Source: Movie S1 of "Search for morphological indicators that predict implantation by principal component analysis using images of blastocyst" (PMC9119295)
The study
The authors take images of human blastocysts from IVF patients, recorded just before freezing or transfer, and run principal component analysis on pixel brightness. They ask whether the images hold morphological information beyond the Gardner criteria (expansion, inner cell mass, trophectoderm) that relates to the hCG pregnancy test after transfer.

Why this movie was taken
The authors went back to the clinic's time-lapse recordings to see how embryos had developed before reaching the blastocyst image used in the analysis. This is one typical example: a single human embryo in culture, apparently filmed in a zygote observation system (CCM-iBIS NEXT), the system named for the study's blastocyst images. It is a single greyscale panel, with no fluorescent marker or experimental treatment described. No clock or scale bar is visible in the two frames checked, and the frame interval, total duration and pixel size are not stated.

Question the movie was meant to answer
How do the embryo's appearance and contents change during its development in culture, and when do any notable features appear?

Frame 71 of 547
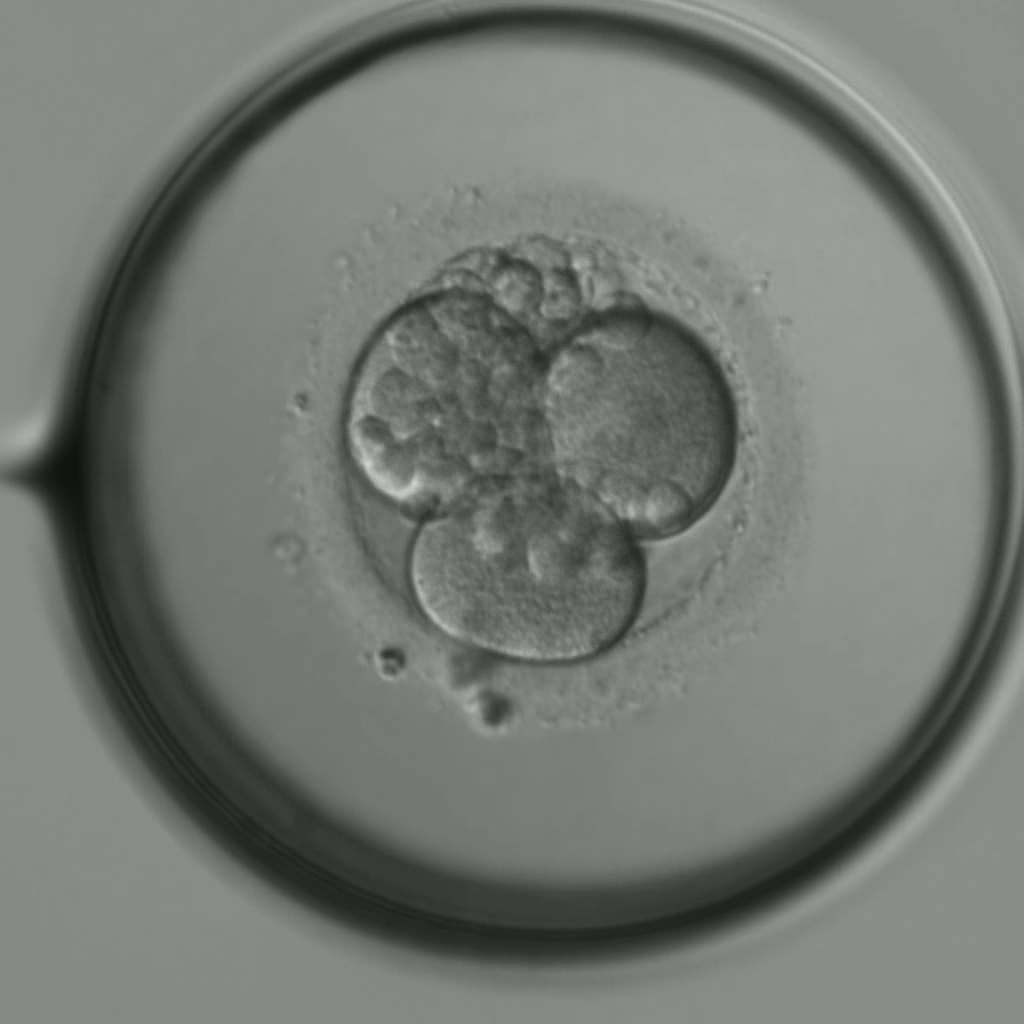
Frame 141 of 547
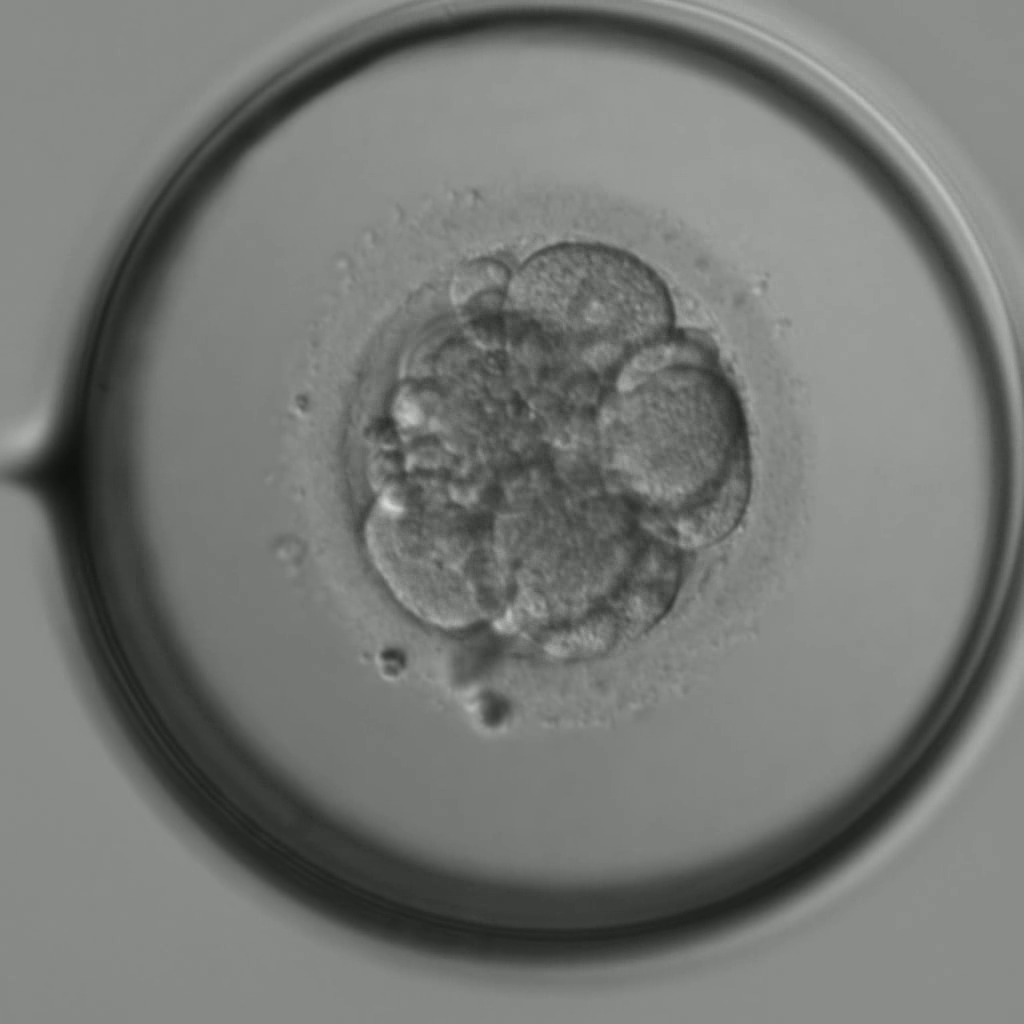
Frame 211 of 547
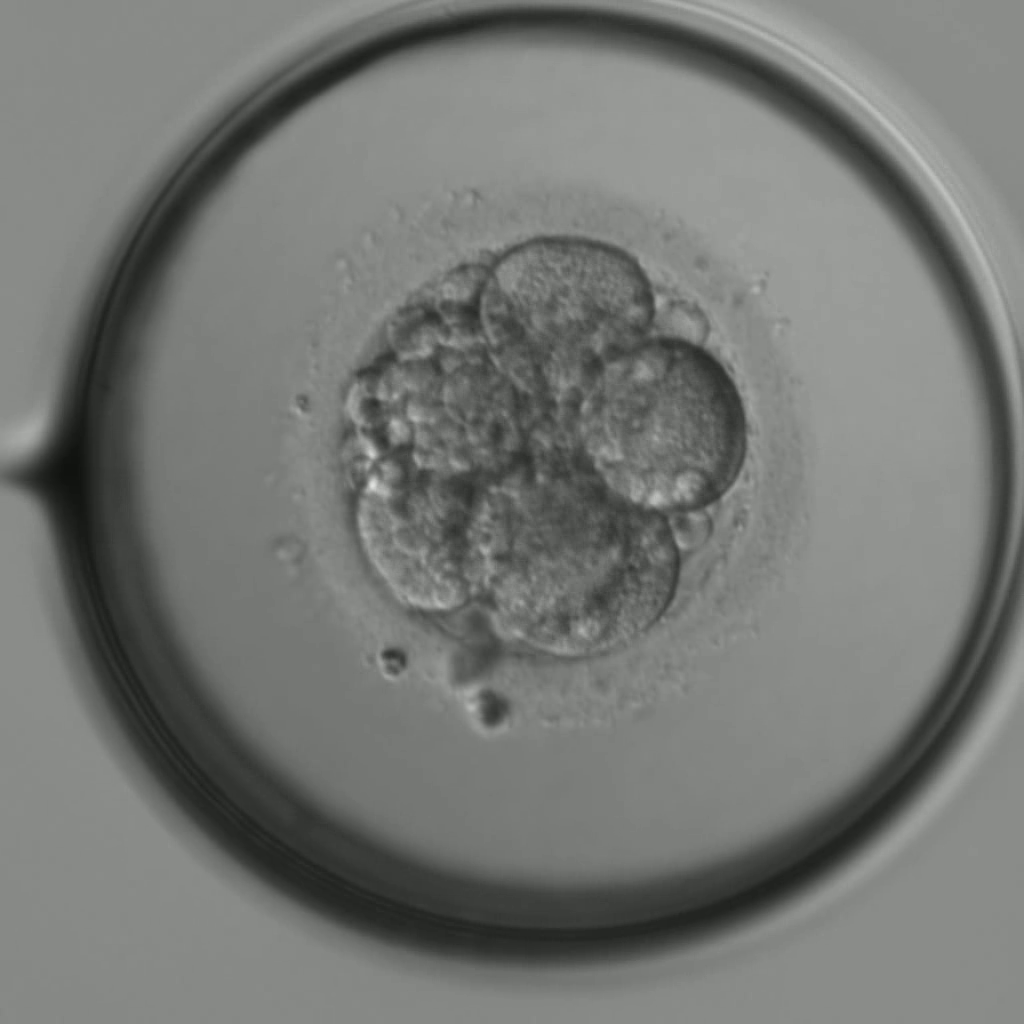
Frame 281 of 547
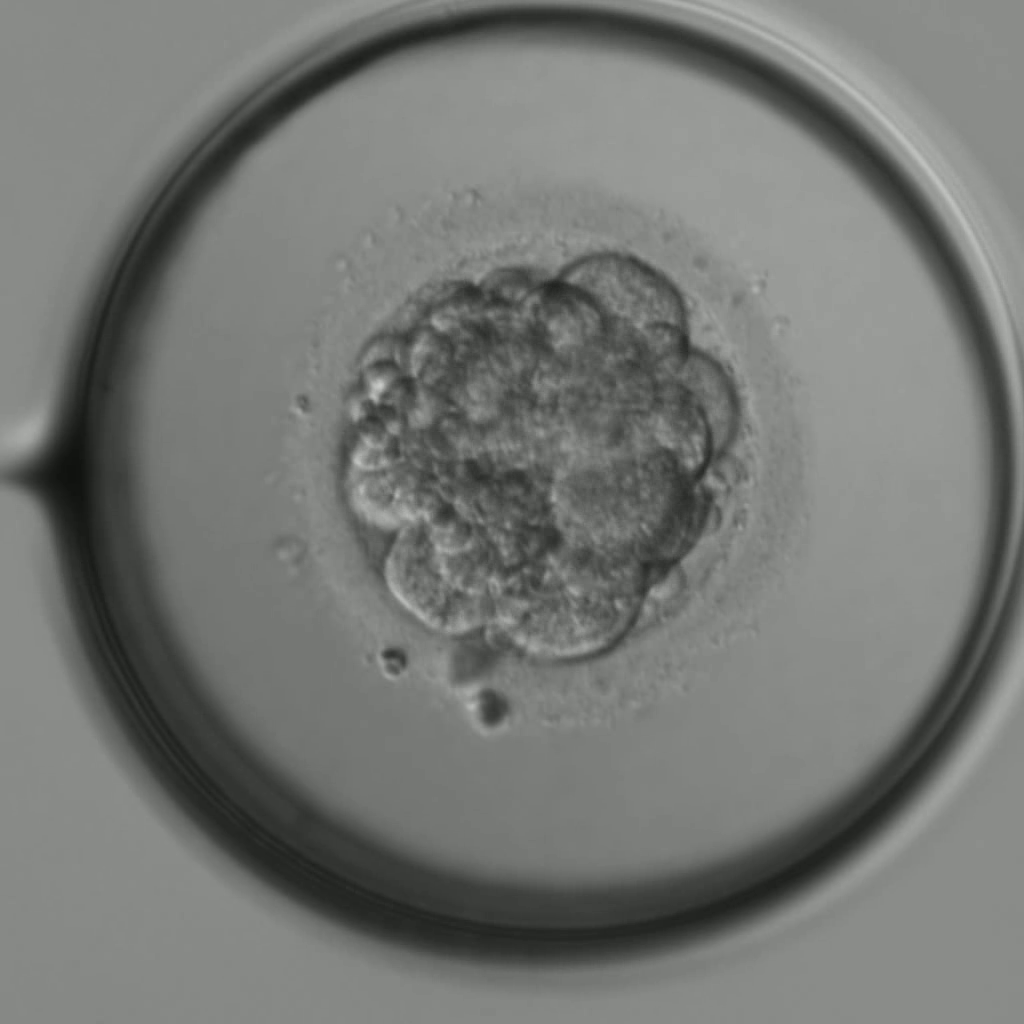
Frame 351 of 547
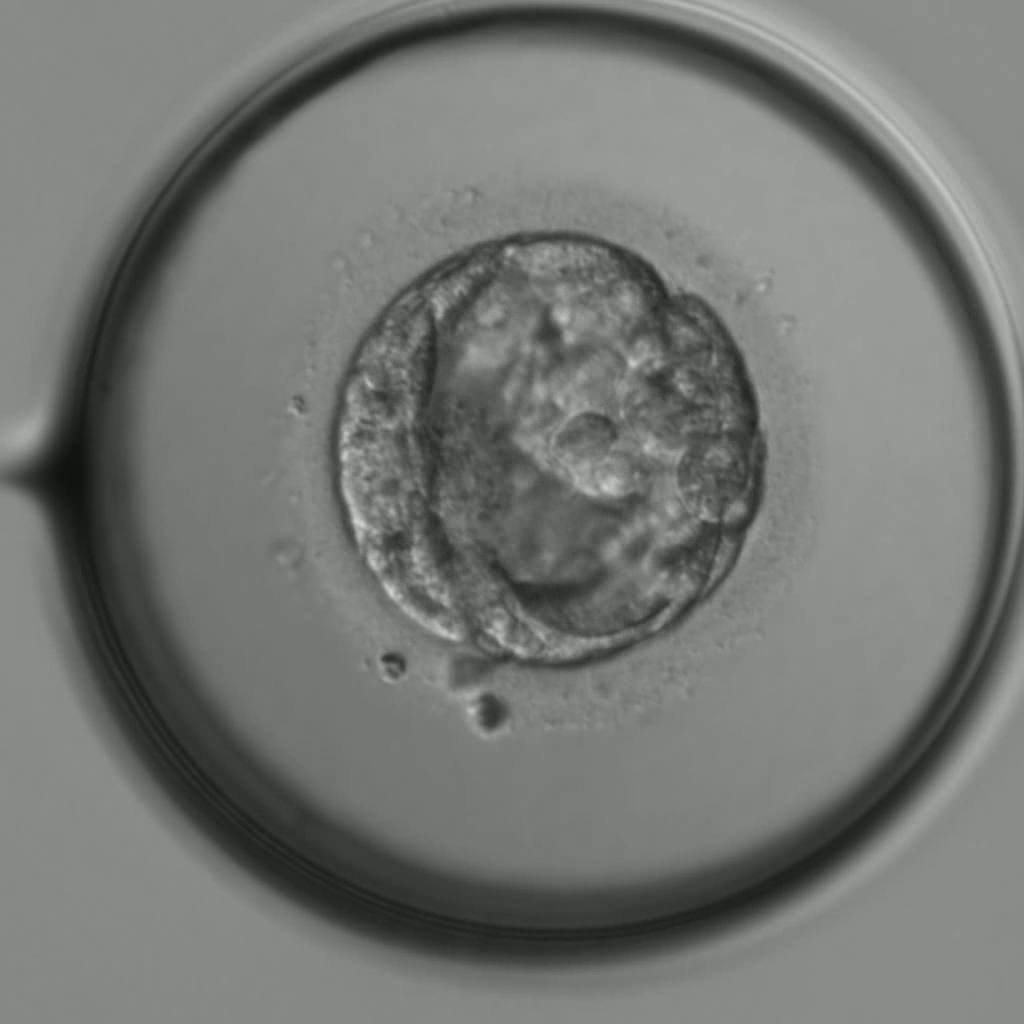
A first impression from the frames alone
The fragment-rich side becomes the crescent, and fragments stop being distinct between embryo and zona. Seen: fragments arise at the first cleavage, lie between two cells and the zona at the four-cell stage, and crowd one side from about frame 141. That side shows a lobed outer layer over a smoother lining at about frame 344 and one granular crescent with a smooth outer edge by frames 359 to 365, where distinct fragments are no longer obvious. Inference: fragments may have been taken up by cells, flattened between wall and zona, or moved out of focus, or excluded cells may have rejoined the wall. If so, a visible feature of the transfer-stage image would date from the first division. Continuity of material, as opposed to position, is not shown.

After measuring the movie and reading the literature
Left-out material is squashed into a crescent
In one human embryo, cell fragments and at least one left-out cell lie between the embryo and its shell and appear to be pressed into a smooth-edged crescent as the blastocyst swells, a process the authors already describe in general as squashed debris.

What cannot be tested comes first. This is one embryo in one focal plane, without membrane or DNA labels, and the paper has no second movie. Whether cells took up fragments, or left-out cells rejoined the wall, is open.

The observation holds in this one embryo. Fragments appear at the first cleavage, and by frames 359-366 the left side shows a smooth-edged granular crescent without distinct fragments. The link to the first division is weaker than suggested. The visible pile moves to the top during the second division and breaks up during the third, when further blebs form.

The crescent can be followed back from its late form. At 364-366 it has a partition and an inner line next to the cavity. The partition matches a notch between an upper cobbled and a lower smooth lobe, visible from about frame 312. Local matching at the notch beats a displaced control, but it fails at the crescent's ends during a contraction near 348.

Further back, one smooth blastomere divides between 251 and 252. I then tracked both daughters. The lower one can be followed to the lower lobe at 366, with 0 of 113 steps below 0.7 and a forward-back error of 12 px. Its weakest step (0.81) equals the highest null value, so this is support, not proof. The upper daughter's site can be followed to 330 and turns cobbled at about 292-305. Whether that cell broke up or fragments rolled over it is not shown.

As the embryo swells from about 214 to 250 px in radius, fragment-scale contrast in the upper lobe falls by about half. Finer detail also falls, by about a third, while debris outside the zona sharpens. A general loss of focus does not explain the change; a local one is not excluded. The best reading is that left-out cells and fragments are pressed between zona and trophectoderm. That pressure flattens them is inferred from timing.

The paper cites this movie for that process: debris is squashed as the blastocyst grows, and Fig. S1 shows the same embryo with arrows on fragments. A review states that fragments usually stay out of the blastocyst and become hard to see as it expands. Excluded cells outside human blastocysts are well described. What is left as new is a probable cell origin for part of one crescent, which is a detail of a known kind.

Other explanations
1. First-division fragments alone form the crescent (about 10%). For: fragments are present throughout. Against: the pile moves and disperses, new blebs appear at later divisions, and the lower lobe follows from a cell dividing at 251-252.

2. Excluded cells rejoin the wall, or cells take up fragments (about 15%). For: fragment outlines disappear, and internalisation of fragments in human embryos is reported (review). Against: an inner line and a partition remain visible to 366. Needs membrane and DNA labels; untested.

3. Ordinary thick trophectoderm or inner cell mass (about 8%). For: granular and one-sided. Against: already a separate outer layer at 336-344; a rounded mass that could be inner cell mass is seen elsewhere in 360-366 (identity inferred).

4. Focus or optical change as the sole cause of the lost outlines (about 5%). For: the 1-2 px contrast in the crescent also falls by about a third. Against: adjacent debris sharpens. Needs a focal stack; untested.

The rivals overlap, so these do not sum to 100.

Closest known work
Nearest: PMC9119295 (source, opened): same embryo, same explanation. Left as new: only a probable cell origin for part of one crescent.

PMC8836137 (review, opened): fragments commonly take no part in blastocyst formation, and this becomes hard to see as the blastocoel enlarges and the zona thins; it also cites time-lapse of fragment internalisation. No tracing of a crescent in the passages read.

PMC7813684 (bovine, opened): over 42% of expanded blastocysts had cells or fragments in the perivitelline space, hard to see before mechanical separation. Species and method differ.

PMC9883889 (opened): human time-lapse classes of cell exclusion and extrusion; excluded cells stay separate to the blastocyst.

PMC5575028 (opened): cells not incorporated at compaction stay on the outer surface of the blastocyst.

PMC10772106 (opened): 319 of 835 blastocysts came from partly compacted morulae, 204 of them with excluded cells.

PMC8356461, PMC7539487, PMC10310642 (abstract openings only): genetic analysis of expelled cells or debris.

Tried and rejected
Angular texture map: dominated by cell outlines and the annulus edge; it did not reproduce the visible move of the pile to the top, so it does not support a fixed or a moving side.
Automatic inner-boundary trace: hit its depth limit and jumped between the two inner lines; areas not used, so conservation of the crescent's area is untested.
Band ratio for granule size: stayed about 3.1 while cobbling was visible by eye, so it failed its control; contrast is used instead.
First polar script failed on array shape and was rerun.
The upper daughter's track was stopped at 330, so its continuity from 330 to 366 rests on the lobe and notch seen by eye and in a check.

